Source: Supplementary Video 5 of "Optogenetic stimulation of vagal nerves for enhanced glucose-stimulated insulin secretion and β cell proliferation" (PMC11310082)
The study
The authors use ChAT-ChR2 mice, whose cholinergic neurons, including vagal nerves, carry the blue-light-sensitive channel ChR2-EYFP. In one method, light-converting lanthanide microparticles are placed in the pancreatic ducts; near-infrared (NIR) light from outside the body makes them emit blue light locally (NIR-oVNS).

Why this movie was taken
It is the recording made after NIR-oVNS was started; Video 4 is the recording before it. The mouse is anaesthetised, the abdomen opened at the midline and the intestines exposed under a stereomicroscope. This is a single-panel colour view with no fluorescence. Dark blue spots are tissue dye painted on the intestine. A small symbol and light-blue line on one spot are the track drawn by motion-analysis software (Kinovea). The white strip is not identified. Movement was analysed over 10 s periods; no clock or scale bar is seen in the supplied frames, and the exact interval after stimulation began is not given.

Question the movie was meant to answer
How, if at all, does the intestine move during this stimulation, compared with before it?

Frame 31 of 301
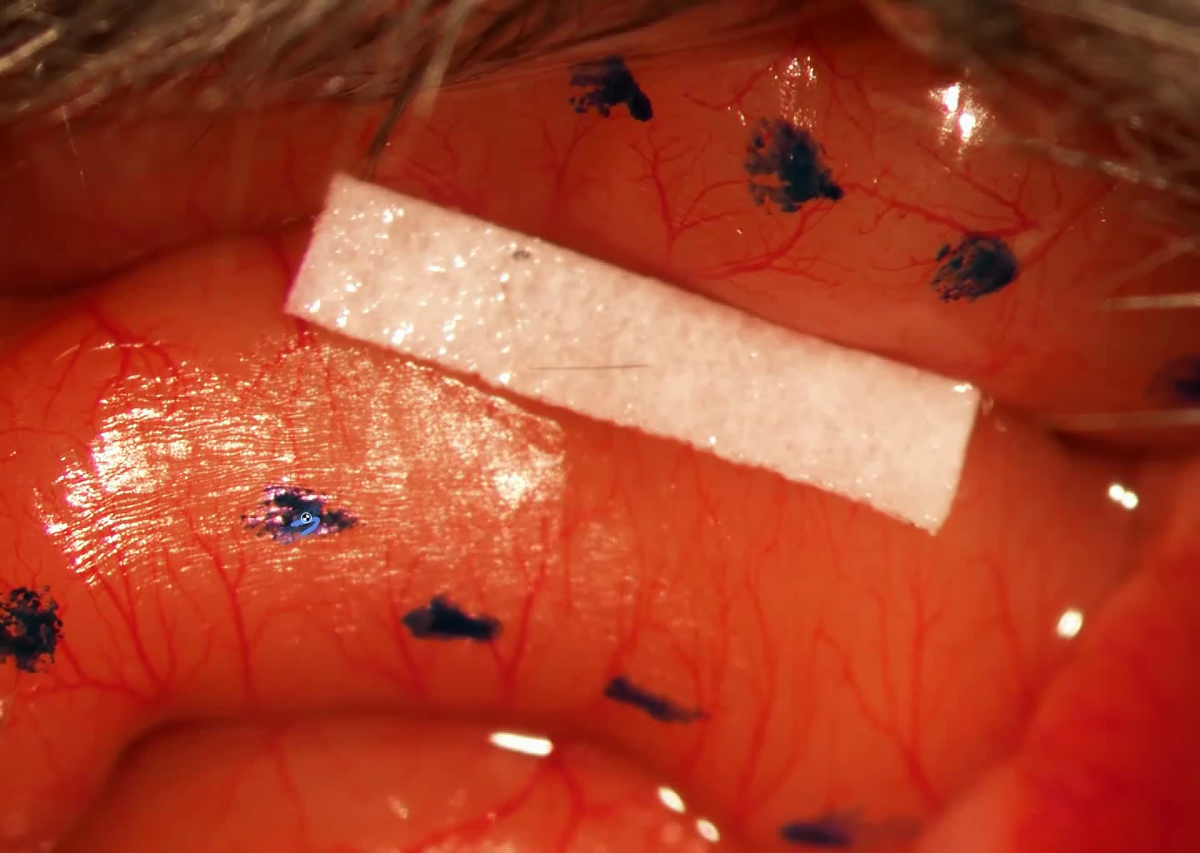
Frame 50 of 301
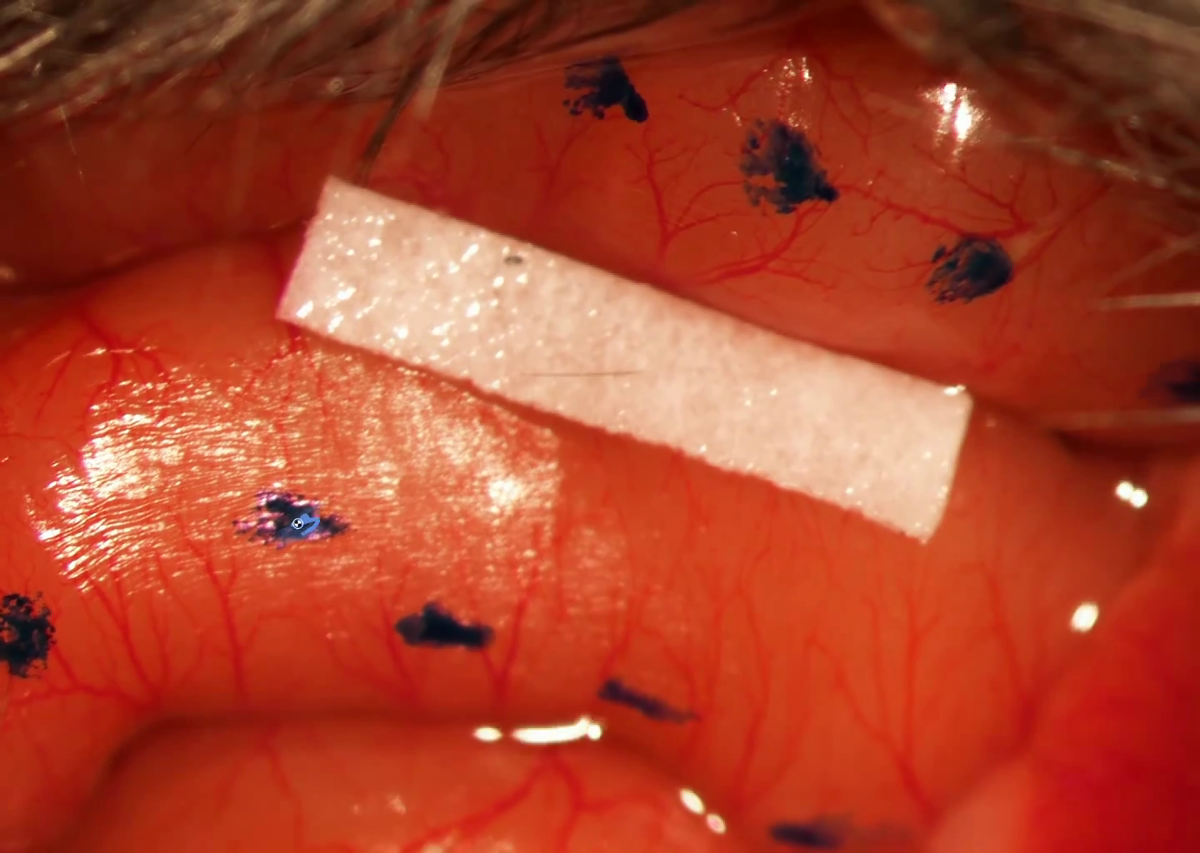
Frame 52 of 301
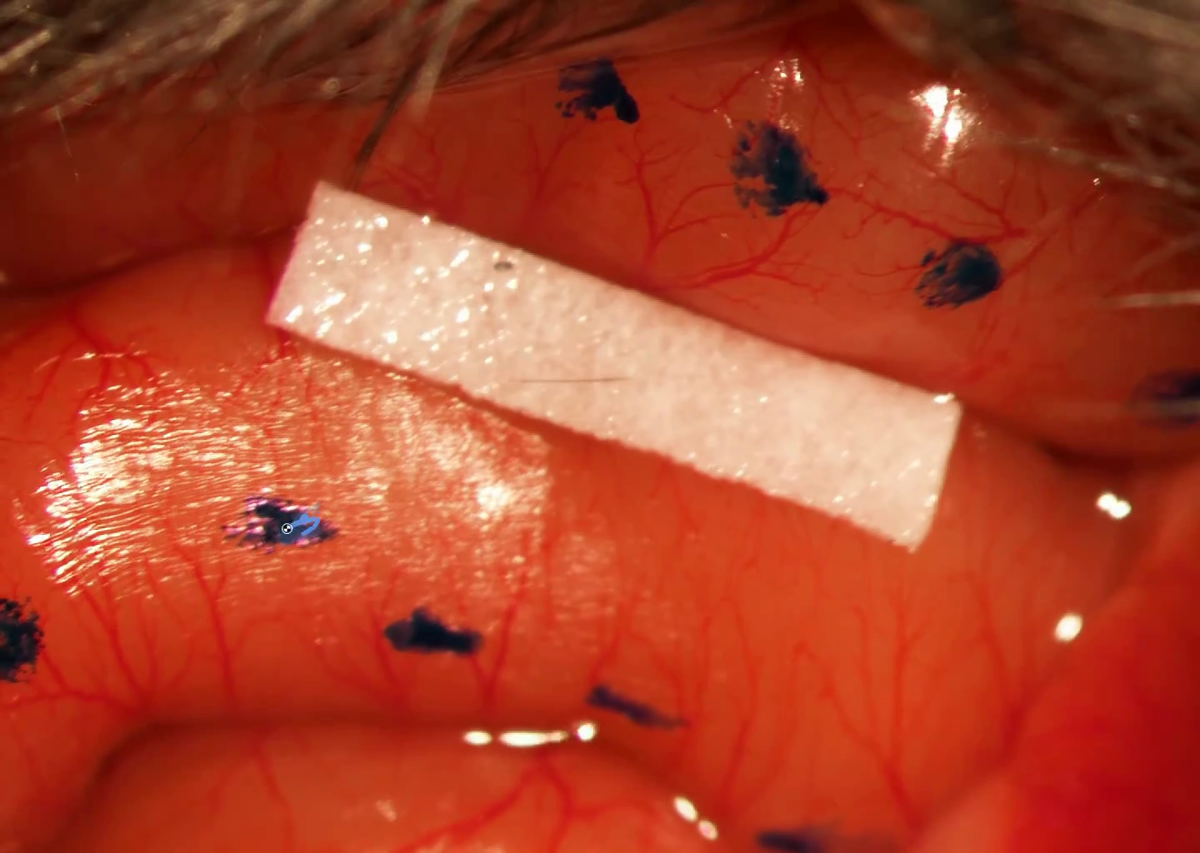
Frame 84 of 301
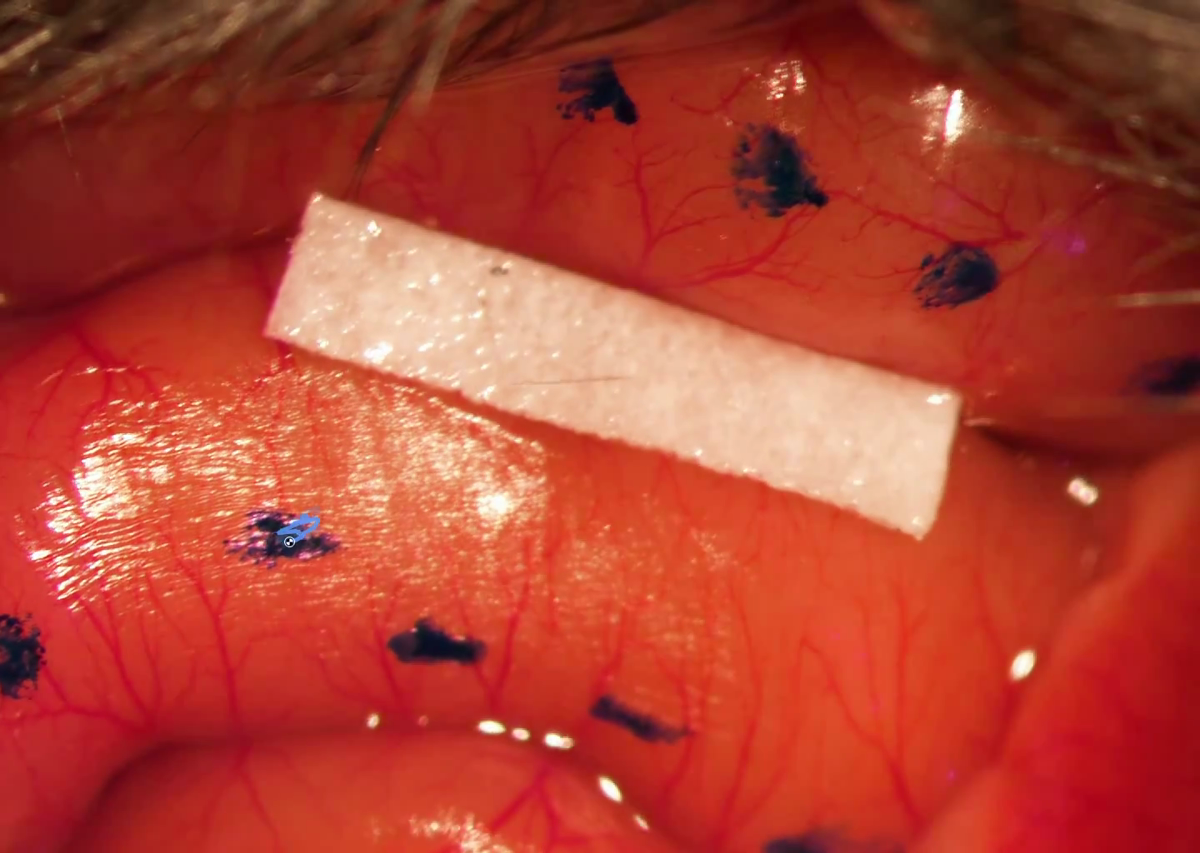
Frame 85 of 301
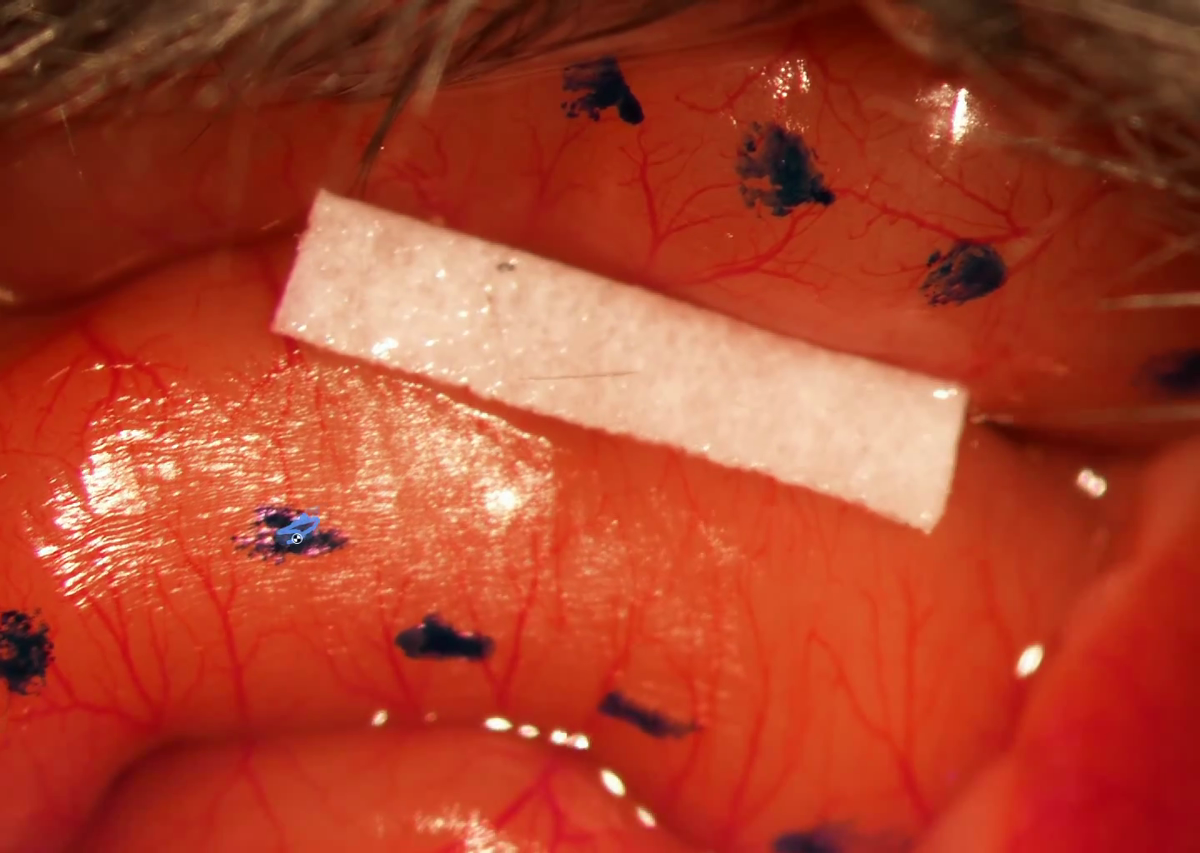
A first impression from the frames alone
The adjoining loop's rim breaks into a beaded row and smooths out again, in step with the slow swing of the central loop. Seen: the rim has few or no glints around frames 9-24, one or two smooth ones around 112-138, and smooth ones again around 206-258. It carries a row of separate beads around 61-86, 155-198 and 281-301. The beads return at nearly the same place each time. They first spread away from the bend (31 to 69, 146 to 162, 266 to 281) and then retreat toward it (86 to 121, 198 to 215). The beaded phases fall when the central loop lies inward, with a similar spacing of about 110 frames. The notes describe these glints one episode at a time and settle on rolling or a fluid film, without treating them as a repeating cycle. Inference: this loop's wall changes tilt or fine folding rhythmically and may be the hidden driver of the slow swing. A low-amplitude contraction that wrinkles the serosa is possible. The back-and-forth course favours rolling over a one-way propagating wave.

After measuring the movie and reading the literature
Glint beads appear as gut loops draw together
In one mouse, a row of bright spots formed between two gut loops each of the four times the lower loop's border rose close to its neighbour, once before and three times during stimulation, which is most simply lamp light reflecting from slowly moving wet gut; the cause of the movement was not tested.

Where two wet gut loops meet, the crease between them reflects the microscope lamps. The first reader saw these reflections alternate between smooth streaks and rows of beads, in step with a slow swing of the central loop, and suggested rhythmic tilting or wrinkling of the adjoining loop that might drive the swing.

First, what failed or could not be tested. The tie to the swing is not fixed: 4 of 5 full inward swings carry beads away from the bend. The exception, near frame 191 of Video 4, is that movie's deepest. No file allows a test of muscle activity, and no second animal shows this crease.

The alternation itself is real. Registered to a dye mark, Video 5 shows three beaded episodes (about 61-99, 149-199, 274-297) at all four thresholds tried. Video 4, before stimulation, shows one full episode, 69-135. Stimulation is therefore not required; whether it changes the rate cannot be judged from one mouse.

The beads are not simply one rim breaking up. In selected frames, 7 of 7 streaks lay 8-26 px onto the adjoining loop, while 13 of 21 beads lay on the central-loop side and 20 of 21 no further than 5 px beyond the crease. An automatic version over all frames was noisy and did not show this clearly.

Beads go with closeness of the loops. In 4 of 4 high rises of the glint line toward the central loop beads appeared, and in the one shallower full rise they did not. This measure uses the same glints. An independent border edge gave AUC 0.79 in Video 5 and 0.98, probably inflated by glints, in Video 4.

The simplest explanation, inferred at about 80%, is that lamp images jump between differently tilted wet surfaces as the loops shift. The adjoining border probably moves itself, since the glint line travels 50-56 px while the central mark moves 15-17 px vertically. It does not lead: it follows sideways motion by about 8 frames, weakly in Video 4, and is nearly simultaneous with vertical motion. The driver idea is unsupported but not disproved.

Breathing, every 24-32 frames, is too fast. Blue flashes every six frames fit the stated 5 Hz pulses, giving cycles of 3-4 s, slower than the 37-40 contractions per minute reported for mouse small intestine.

The paper plots one tracked mark and finds no significant NIR effect. The nearest work opened already uses reflected light to map gut movement. What remains is one ordinary instance, and a caution that one mark misses the neighbouring loop.

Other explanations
1) Low-amplitude contraction wrinkling the adjoining loop's serosa. For: beads return to similar places, as folds would. Against: no folds seen between glints; 13 of 21 beads lie on the central-loop side of the crease. Not excluded: 8 of 21 lie on or beyond the line, and a real wrinkle on a hidden face would look similar. About 12%.
2) Adjoining loop as hidden driver of the swing. For: its border moves more vertically than m3. Against: glint height follows m2 x by about 8 frames (r 0.73 Video 5; only 0.38 Video 4) and is nearly simultaneous with m2 y (lag 0-2, r -0.63, -0.67). The border-edge lag is inconsistent (19 frames in Video 5, 1 in Video 4). It never clearly leads, but under three cycles cannot settle direction. About 10% (may hold together with the reflection account).
3) Breathing. Against: 19 measured breath intervals of 24-32 frames against bead onsets 88 and 125 frames apart; beads persist across breaths. About 3%.
4) Stimulation. Video 5 has three episodes, Video 4 one full. Against causing the pattern: it occurs before stimulation, and flashes continue through beaded and unbeaded states. A change in its rate is untested (one mouse, one movie per state).
5) Splice or tracking artefact. Mark match scores are 0.92 or higher; no cut in frame differences. About 2%.

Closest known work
Nearest opened: PMC5900429, a review of gut video mapping. Same: I-maps use reflected light to follow gut movement not necessarily due to contraction; it also covers pendular contractions. Left as new: only this instance, beaded lamp reflections in the crease between two mouse loops.
PMC7817771 (opened): mouse intestine ex vivo, contractions about 37 per min, quoting about 40 per min in unanaesthetised mice; inhibitory patches at 4-8 per min. Here about 14-20 per min if 30 frames/s, matching neither; too few cycles to classify.
PMC3991651 (not opened, abstract): pendular longitudinal contractions in rat duodenum ex vivo; similar back-and-forth motion, no glints described in the abstract.
PMC4749382 (not opened, abstract): specular highlight deformation as a shape cue; same optics, different subject.

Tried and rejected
Vessel-fork tracking on the adjoining loop: scores fell to 0.06 in Video 5, traces discarded. Automatic crease side over all frames: many outliers, weak and inconsistent; replaced by local profiles in chosen frames, a selection that may flatter the result. Darkest-crease height: AUC 0.55 in Video 5. Border edge in the camera frame: 0.62 in Video 5. Threshold fitted on Video 5: 75% there and 88% in Video 4, little above base rates of 63% and 80%. Peak correlations at lags of 40-60 frames: rejected as effects of two to three cycles. A check ran out of memory and a check returned no output.

